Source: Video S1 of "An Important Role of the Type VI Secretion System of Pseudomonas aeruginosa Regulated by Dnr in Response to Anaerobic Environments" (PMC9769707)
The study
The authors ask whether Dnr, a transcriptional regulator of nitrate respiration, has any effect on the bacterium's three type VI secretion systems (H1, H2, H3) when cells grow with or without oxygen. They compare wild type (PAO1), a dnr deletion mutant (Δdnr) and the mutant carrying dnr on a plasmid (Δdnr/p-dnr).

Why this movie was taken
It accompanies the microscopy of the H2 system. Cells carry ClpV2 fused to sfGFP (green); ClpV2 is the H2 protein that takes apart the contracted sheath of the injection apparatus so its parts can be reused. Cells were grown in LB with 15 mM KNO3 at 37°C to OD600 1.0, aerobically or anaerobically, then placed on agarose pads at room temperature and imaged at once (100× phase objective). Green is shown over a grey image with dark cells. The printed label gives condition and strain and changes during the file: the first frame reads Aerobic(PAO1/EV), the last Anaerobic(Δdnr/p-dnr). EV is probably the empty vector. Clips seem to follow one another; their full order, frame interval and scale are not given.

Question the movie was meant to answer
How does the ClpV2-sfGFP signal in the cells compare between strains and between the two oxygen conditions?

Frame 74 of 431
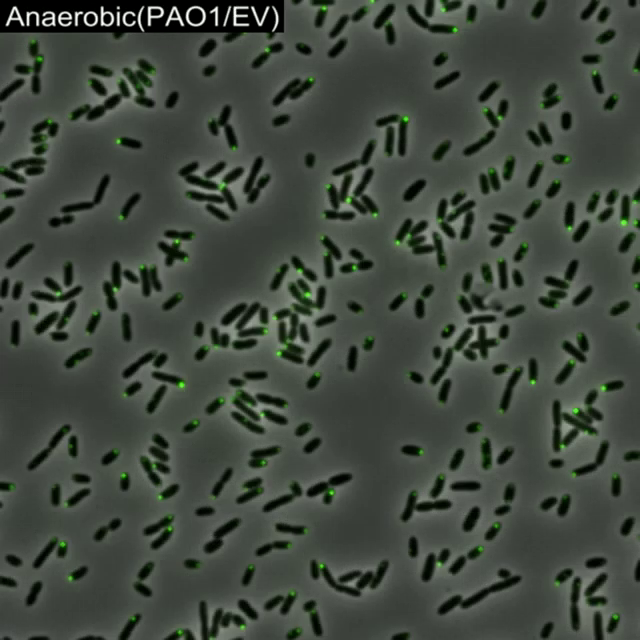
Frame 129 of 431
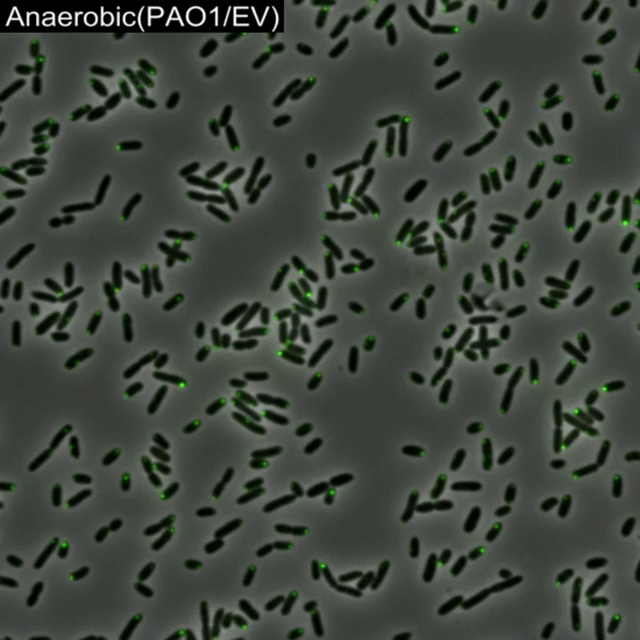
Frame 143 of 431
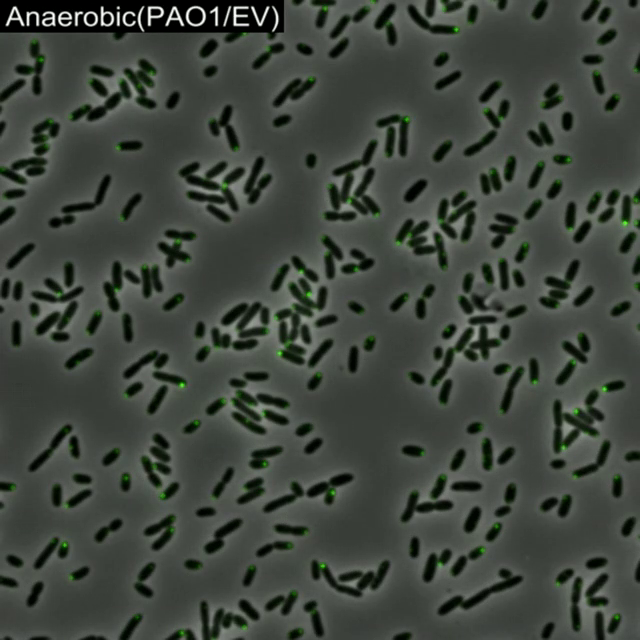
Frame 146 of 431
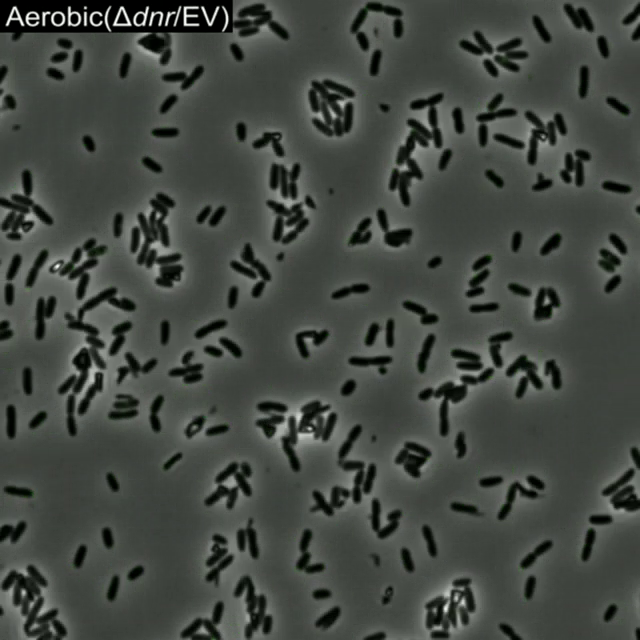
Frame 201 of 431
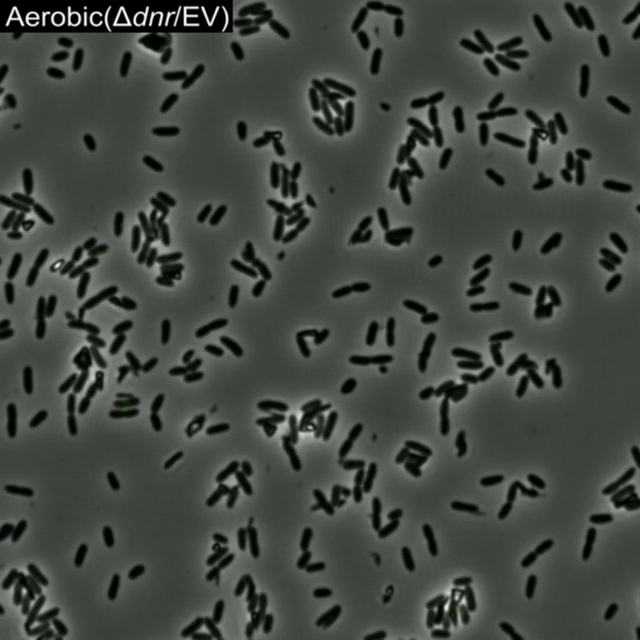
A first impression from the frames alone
ClpV2-sfGFP sits in long-lived polar clusters instead of cycling. Frames: the same rods keep the same polar foci to the end of each clip, and no focus clearly forms, disperses or moves within its cell. One swinging wild-type rod carries its focus with it. Established: in other type VI systems ClpV gathers on contracted sheaths and leaves within seconds to minutes. Inference: most of these foci are probably not firing events. They could be stalled contracted sheaths, a polar ClpV2 store, or aggregated fusion protein. Counting foci as active H2 machines could therefore overstate firing. The unknown frame interval is the main weakness.

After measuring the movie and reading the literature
ClpV2 spots stay fixed at cell poles
In Pseudomonas grown without oxygen, 378 of 383 glowing spots of an injection-machine protein were still in place at the end of their clips, so a spot seen once is not by itself good evidence that the cell is firing.

What is missing comes first. The tests that would show what these foci are (the fusion in a sheath or baseplate deletion, a labelled H2 sheath, bleaching recovery, the true interval) cannot be run on this file. The cause is untested.

When a type VI machine fires, its sheath contracts and ClpV gathers on it, takes it apart and leaves. The first reader saw foci that do not come and go, and doubted that they can be counted as active machines.

The observation holds. In anaerobic wild type, Δdnr and complemented cells, 145 of 147, 30 of 30 and 203 of 206 foci are still in place at the end, against 1-5% by chance. Of the 184 foci that could be assigned to clean rods, 91-94% are polar, and typical net displacement is below one pixel. One wild-type rod swings and carries its focus.

Some measurements go the other way. In the complemented clip 9% of late foci start dim. Of the 30 strongest risers, 22 rise with a field-wide change in green, but seven rise later and may be real. Individual foci dim or brighten, and I inspected only 18 of 71 changed spots. Compression matters: of 48 artificial blinking foci, 43 survived encoding below the file's average size, but 12 at half that. Brief or dim events could be hidden.

The interval is not given. Pictures update every 2.4 playback frames in three of four clips tested, about 30 images per clip. The group's earlier movies of this fusion were 10 min at one image per 20 s, played at 10 per second. Ten in an assumed 24-per-second file gives 2.4, so about ten minutes is likely, as inference.

Stalled contracted sheaths, perhaps after washing into PBS, a polar store, aggregated fusion, or a fixed site with exchange all fit. Persistent focus is what is seen; stalled or inactive is not.

The paper counts foci as 'T6SS activated' and pictures them at poles, without mentioning lifetime; the supplement adds no interval or deletion control. Its finding that foci and ClpV2 protein depend on Dnr is untouched. What weakens is reading each focus as assembly or firing.

The nearest paper counted H2 activity from dynamic ClpV2-mNG foci and excluded tracks over two minutes. If the ten-minute estimate is right, most foci here would fail that rule. Burkholderia ClpV-5 forms polar foci without any apparatus. What remains new is the measured persistence of polar ClpV2 in these anaerobically grown strains: a new case of a known kind.

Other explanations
Rivals overlap, so chances do not sum to 1.
1) Clip only seconds long. For: interval not printed. Against: a rod swings and cells settle; about 30 images fit this group's 20 s x 30 protocol. About 10-15%.
2) Compression hid turnover. For: at 56 kB, 36 of 48 injected foci vanished; the encoder is unknown. Against: at 119 kB, below the file's mean, 43 of 48 were recovered; the swinging focus moves. About 10% as main cause; likely for some short or dim events.
3) Preparation: washing into PBS and imaging at room temperature stopped cycling; ClpV needs ATP (established). Fits the pixels; no test here. About 30%.
4) Aggregated fusion. For: polar, bright, immobile; one unusually bright Δdnr cell has several fixed blobs. Against: one main band on the blot, which does not exclude aggregation. About 25%.
5) Apparatus-independent polar anchoring, as for ClpV-5 of B. thailandensis. Against: in V. cholerae, P. aeruginosa and S. marcescens, ClpV foci were lost without apparatus components (as summarised). About 15-20%.
6) Slow genuine H2 cycle: H2 sheaths stay extended a long time before firing, but ClpV marks the contracted state. About 15-20%.

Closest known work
NEAREST: PMC11323562 (opened): ClpV2-mNG and TssB2-mCherry2 in P. aeruginosa; dynamic H2 sheaths, ClpV2 foci forming at contraction; activity counted from dynamic ClpV2 tracks, tracks >12 frames (2 min) excluded. Same protein; the rule suggests, but does not state, that long-lived tracks occurred. Differs: LB pads, 30°C, no anaerobic growth; position and persistence not described in passages read.
PMC6907878 (opened): same group and fusion, foci counted as H2 activation, movies 10 min at 20 s; lifetime not discussed in passages read; its movies not opened.
PMC6394029 (opened): ClpV-5-sfGFP of B. thailandensis, 81% polar foci, still present without the T6SS-5 cluster, less dynamic than ClpV-1. Same kind of behaviour; other system and organism.
PMC11106082 (opened): H2 sheaths stay extended long before firing; sheath, not ClpV2.
PMC4239648, PMC8855297, PMC12757424, PMC13650128 searched for foci or related words: nothing matching returned; not read in full.
LEFT AS NEW: measured persistence and polar position of ClpV2 foci in anaerobically grown PAO1 and Δdnr strains.

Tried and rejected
Channel offset: foci point in varied directions around cells, mean vector at most 0.23. Field drift: <=1 px in anaerobic clips, corrected. New foci in the complemented clip: 22 of 30 synchronous with a field-wide change; 7 late ones not rejected. Mid-clip changes: 18 of 71 inspected, mainly foci carried by moving cells; 53 not inspected. Falling wild-type pattern correlation suggested turnover, but per-focus tracking showed small shifts and dimming. Compression: partly rejected. A first re-encoding attempt failed for lack of cv2.

